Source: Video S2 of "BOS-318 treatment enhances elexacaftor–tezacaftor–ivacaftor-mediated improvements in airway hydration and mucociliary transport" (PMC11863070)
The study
The authors grow primary human bronchial epithelial cells from people with cystic fibrosis (F508del homozygous donors or purchased cells) on Transwell filters at an air-liquid interface until they form a mucociliary layer. They treat them with the CFTR modulator combination elexacaftor-tezacaftor-ivacaftor (ETI), the furin inhibitor BOS-318, or both, and measure ion transport, airway surface liquid height and mucociliary transport.

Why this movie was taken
It is one of three representative mucociliary transport recordings. Fluorescent polystyrene microspheres (1 µm, yellow-green, shown green) were added to the apical surface in 20 µl PBS and filmed 48 h later, at 37°C and 5% CO2, with 30 nM vasoactive intestinal peptide present to stimulate CFTR. The cells themselves are not labelled. Single panel; recordings are described as 10 s long (110 frames here); no clock or scale bar is visible. The treatment is not labelled: the conditions were vehicle, BOS-318, ETI and ETI plus BOS-318, and which one this is remains unsure.

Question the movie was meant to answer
Do the microspheres on the culture surface move, and if so how fast and in what pattern?

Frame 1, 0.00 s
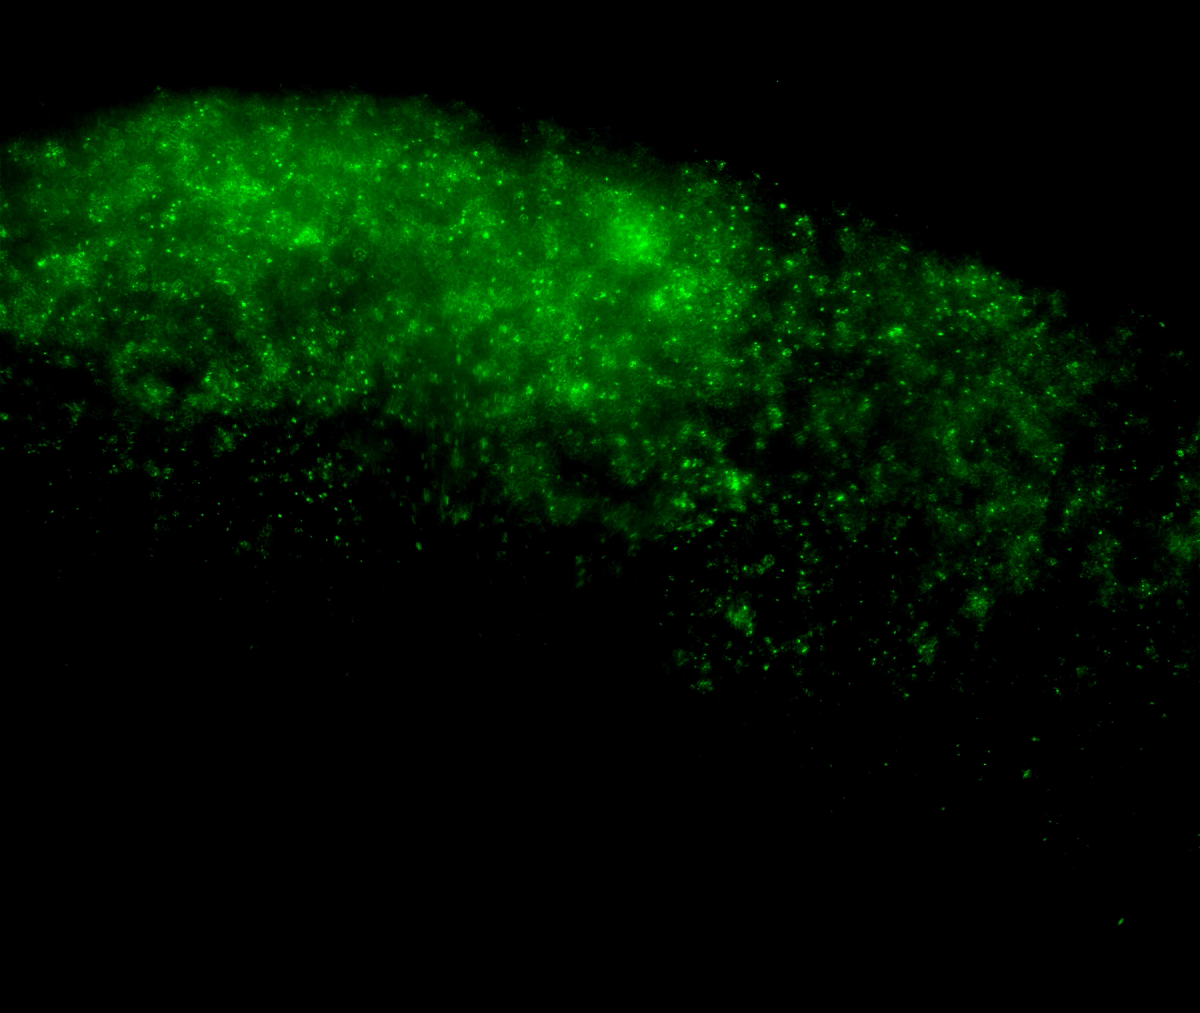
Unlabelled airway epithelial cells lie beneath these beads: ciliated cells whose beating drives the surface layer, and secretory cells that supply mucins. In airway epithelium generally, CFTR secretes chloride and bicarbonate while ENaC absorbs sodium, and water follows, setting the depth of the periciliary liquid and the hydration of the mucus. In cystic fibrosis, F508del CFTR largely fails to reach the membrane and absorption dominates, so mucus thickens and can press on the cilia. ETI restores CFTR, which VIP stimulates here through cAMP; BOS-318 blocks furin, a protease that activates ENaC by cleavage. The beads test whether cilia can move the surface layer, though which treatment this culture received is unknown.

After 48 h the beads have not stayed evenly spread: they are gathered in a dense, hazy, clumped band, with large areas nearly bare. Mucus probably holds them at several depths, since sharp points mix with blurred rings and glow. Past transport could have swept them together, but uneven settling could too. Most beads are round, yet some along the band's inner margin are drawn into short parallel streaks, suggesting that local flow moved them during the exposure. One frame cannot confirm motion or give its speed or direction.

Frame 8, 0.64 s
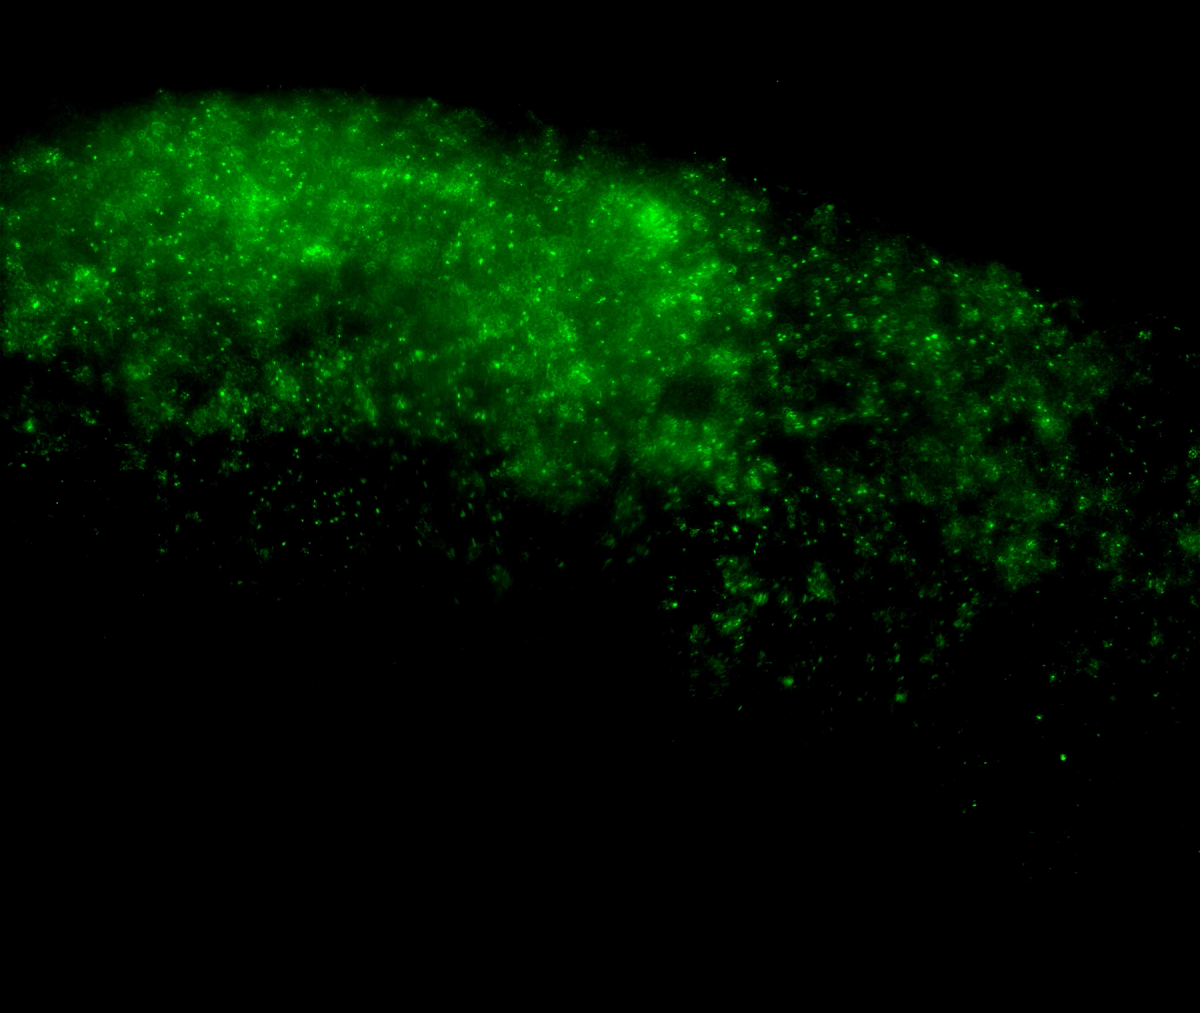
Cilia beneath the beads are carrying the surface layer, and it moves in different directions in different places. Over 0.64 s the left part of the band shifts down and slightly right, a dense clump near its centre moves right and up, and a bead below the right end advances steadily the same way. Another, farther out, heads down and left before leaving view. Stage drift would shift everything alike, and Brownian motion would not carry whole clumps, so regional cilia-driven flow is the best explanation.

Neighbouring clumps keep their grouping over several frames, probably because mucus links them, while gaps between them change shape, so the layer stretches and shears rather than sliding as a rigid sheet. In airway cultures, patches of cilia often differ in beat direction and can set up swirls, but no closed loop is established here. The motion supports the earlier reading of the streaks as flow. Mucus is mobile here, though this does not identify the treatment, and without a scale bar its speed stays relative.

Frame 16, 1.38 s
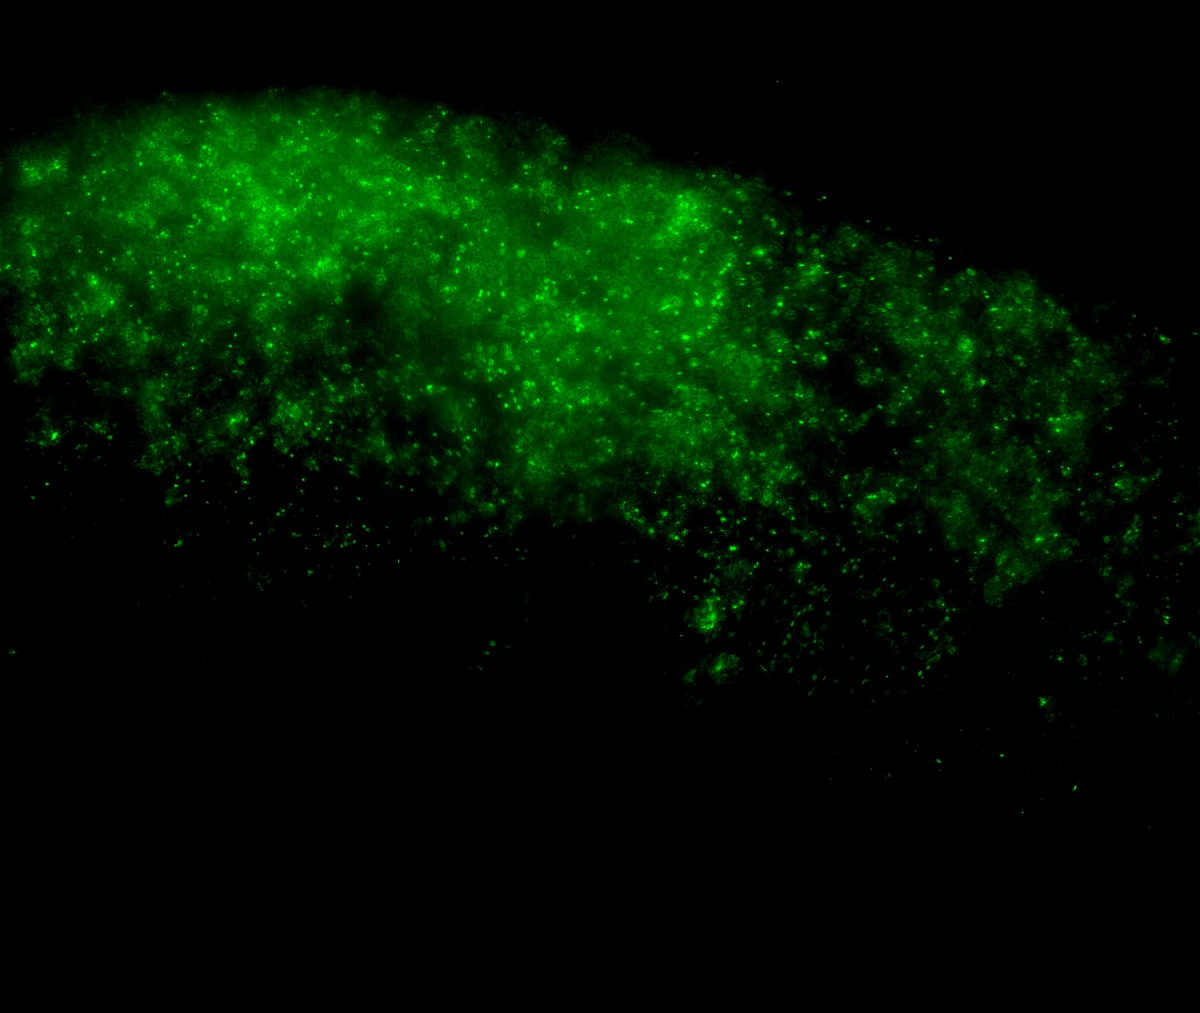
The cilia keep driving this layer steadily, and it is now clearly shearing. The dense clump in the middle of the band travels right and only slightly up, and the left part still drifts right and down. Just below the centre, a loose group of bead clusters drifts the opposite way, leftward, and draws together into tighter clumps. Opposed motion over so short a distance probably means that neighbouring patches of cilia push in different directions, though backflow beside the moving mass is also possible.

The mucus deforms between these flows: a bead-poor hole low in the band narrows and fills within about half a second, while another gap deepens farther left. Such quick closure suggests a yielding, hydrated gel, or mucus at another depth sliding across the hole.

Clump and outlying bead continue without visible stalling or recoil, which argues for net transport rather than elastic rocking of tethered mucus. The paths still do not establish a complete swirl.

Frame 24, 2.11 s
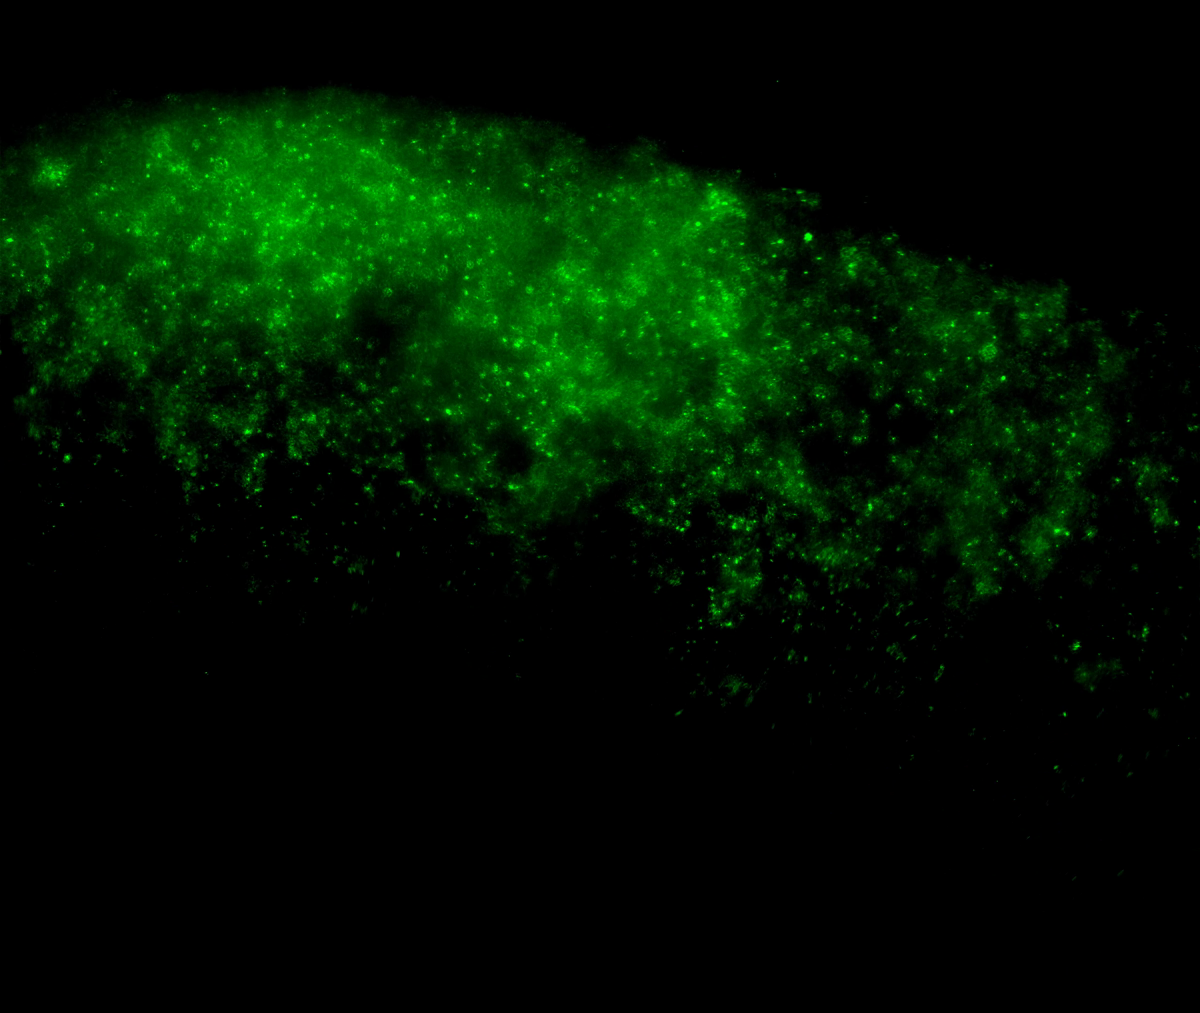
Cilia are still driving net transport, and the flow now varies by place enough to pull mucus apart. A bead just outside the dense mass's leading edge moves right and slightly up without stalling, and the right end of the band also moves outward. Just below, the two tight clumps that had drifted left separate: the upper one now travels right and up toward the band, loosening into a stretched group, while the lower one thins to haze. Mucus probably held these beads together loosely, and shear drew the strands out, although a change in depth could also blur them.

An outlying bead below the right end travels right, then turns downward. Paths that bend like this suggest curved flow, possibly part of a swirl, but a nearby bead still moves right, so no closed loop is shown. Gaps also open within the dense mass and along its lower edge, as expected if adjoining regions of the gel move at different speeds.

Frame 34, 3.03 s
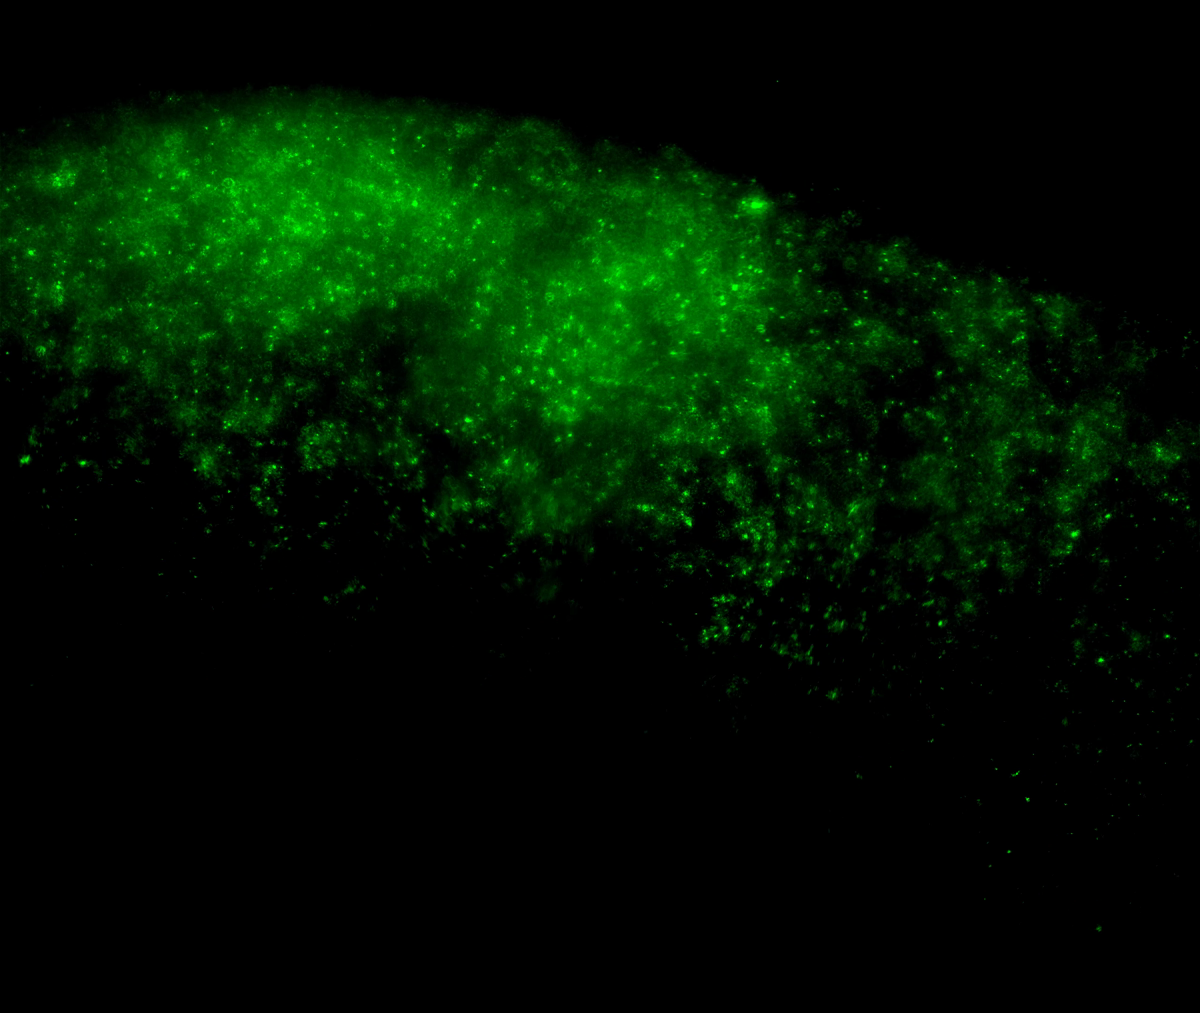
Neighbouring regions of cilia are still moving the mucus at unequal speeds, so the gel is being stretched along its length. A bright knot on the leading upper edge of the dense mass travels right several times farther than one near the band's left end, and a dimmer lane opens between the two regions. The loose cluster below the mass briefly compacts, then spreads into separate beads as it drifts right and up. Mucus holding it was therefore probably weak, although beads at different depths may simply be sliding past one another.

The bright bead ahead of the mass keeps moving right and up at a near-constant pace while blurring into a ring, so it is also changing depth; the surface layer may be uneven or tumbling.

Beyond the right end, one bead moves right and slightly down while another, farther out, moves steadily left and down. This strengthens the case for curved flow, but no bead has completed a loop.

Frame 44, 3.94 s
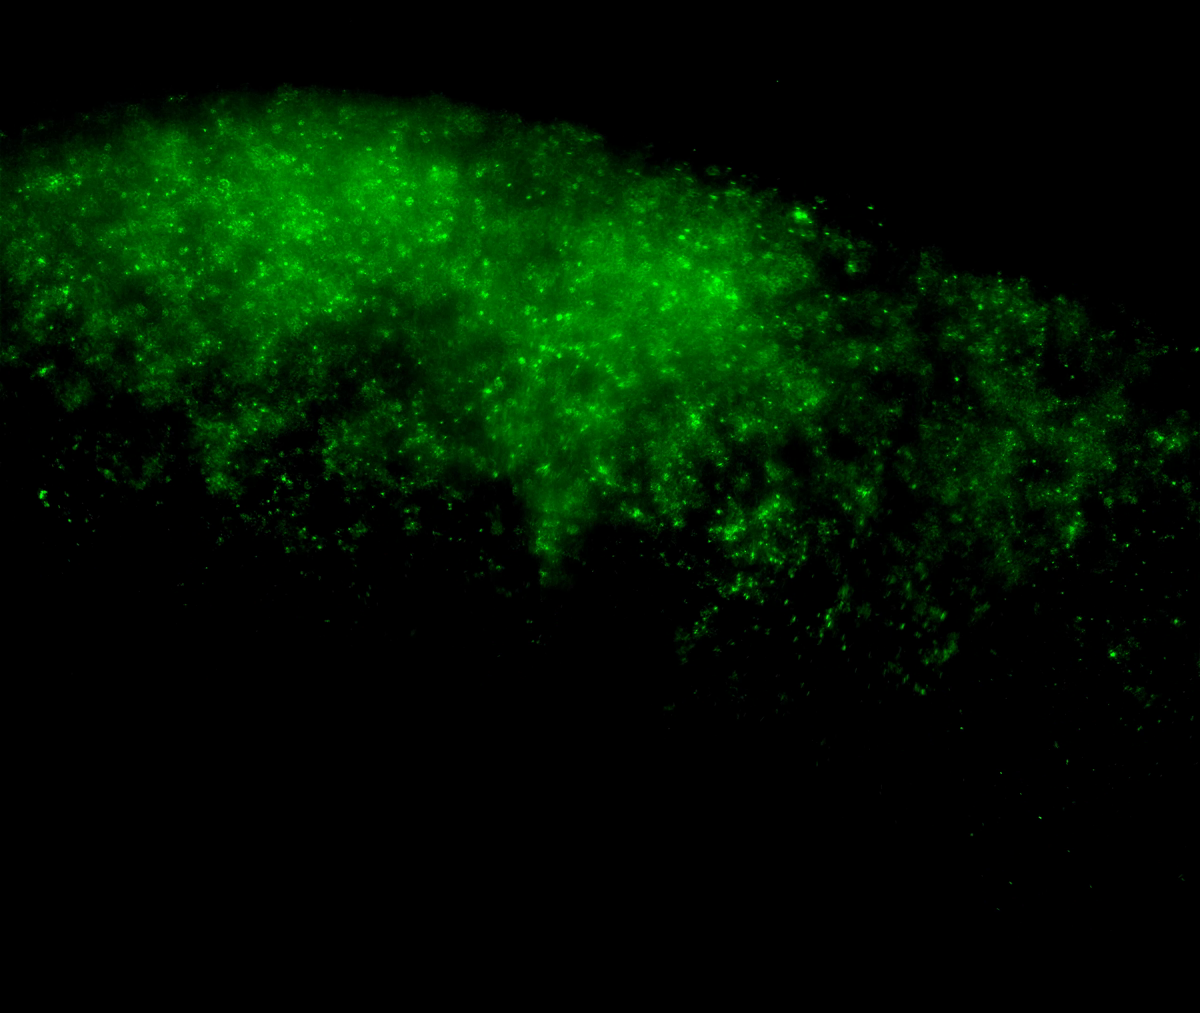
Where the band's left part meets the dense mass, cilia-driven flow has reversed: beads at the inner edge, which descended during the first two seconds, now rise right and up. In other bronchial cultures, ciliary beats under mucus turned by at most about 40° in a day (PMC7242329), so the cilia themselves probably did not turn. The gel or the flow pattern above them more likely shifted, though mucus at another depth could also have come into view.

The rising stream feeds a hazy tongue of mucus into the mass's lower edge. Faint patches below the edge climb and join it by about 3.2 s; beads at the tongue's base then climb quickly while its tip rises only slowly. Drag between fast and slow mucus probably stretches it, although a strand tethered to the epithelium could also lag.

A bright knot on the mass's upper edge moves steadily right and now turns slightly down, and loose clusters right of the tongue descend to the left. Rising on the left, rightward flow above and descent on the right favour a clockwise turn, but beads beyond the right end do not take part and no steady return beneath the tongue is clear.

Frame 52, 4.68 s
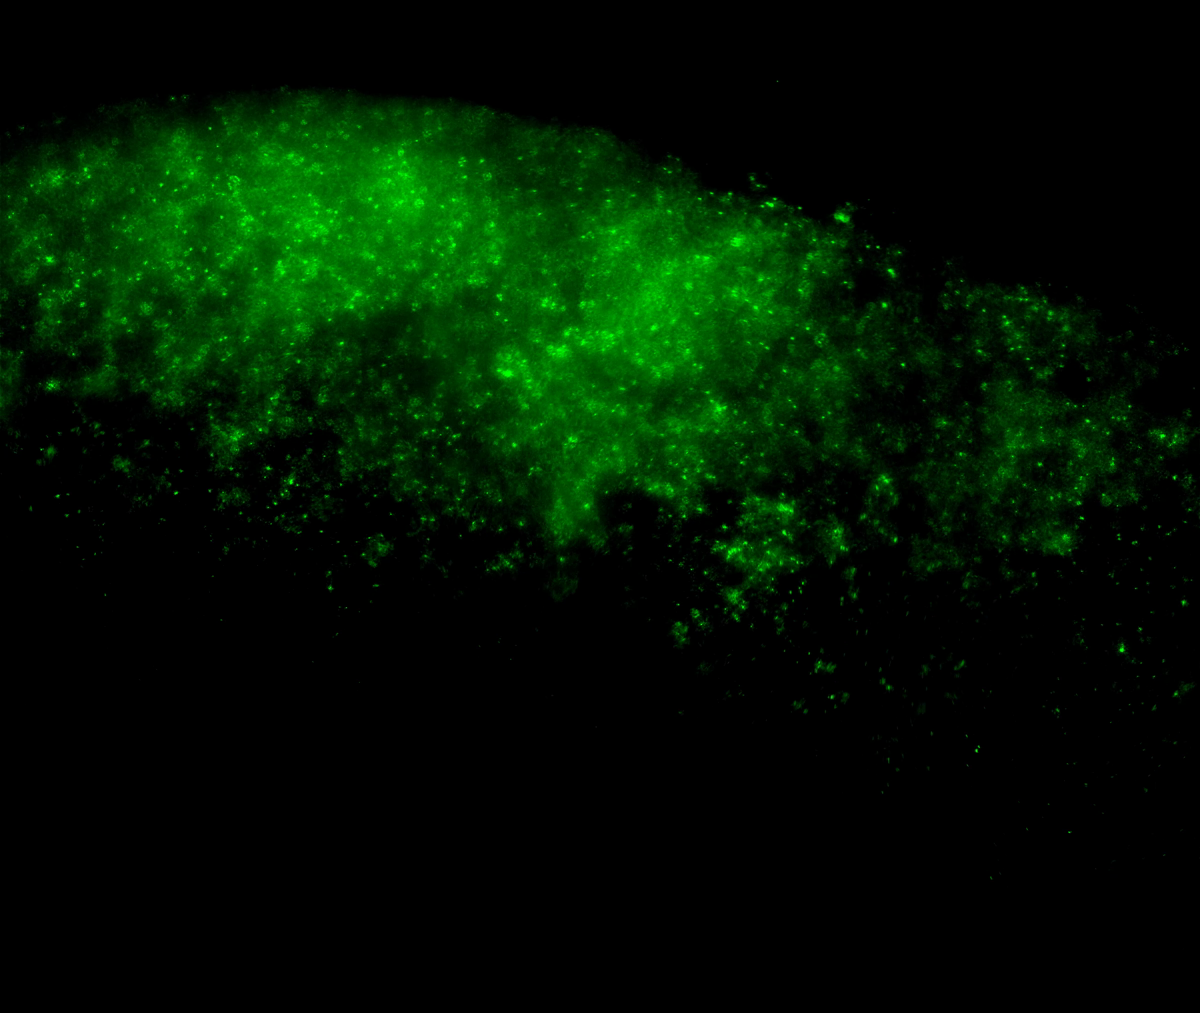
Cilia-driven flow now carries nearly the whole band rightward: the left part, almost at rest just before, joins in at about half the speed of the mass. Its inner edge next to the tongue keeps rising. Motion that spreads across so much of the layer suggests that mucus links the regions mechanically, so beads need not follow the cilia directly beneath them.

The tongue still looks like mucus being taken up into the mass and stretched. Its beads travel right and up, while the tip stays almost in place and fades to a faint remnant beyond a bright, widened stump. Drag from slower fluid or a hold on the epithelium would stretch the strand this way, although a change in depth could also dim the tip.

Right of the tongue, the dark notch deepens. The loose cluster beyond it changes little in position but draws into a tighter clump, probably because mucus links its beads where slow and fast streams meet.

The knot on the mass's upper edge keeps its rightward course, and beads below the right part descend quickly. Beyond the right end, one outlying bead barely moves. The flow therefore curves clockwise on three sides, with no clear return beneath.

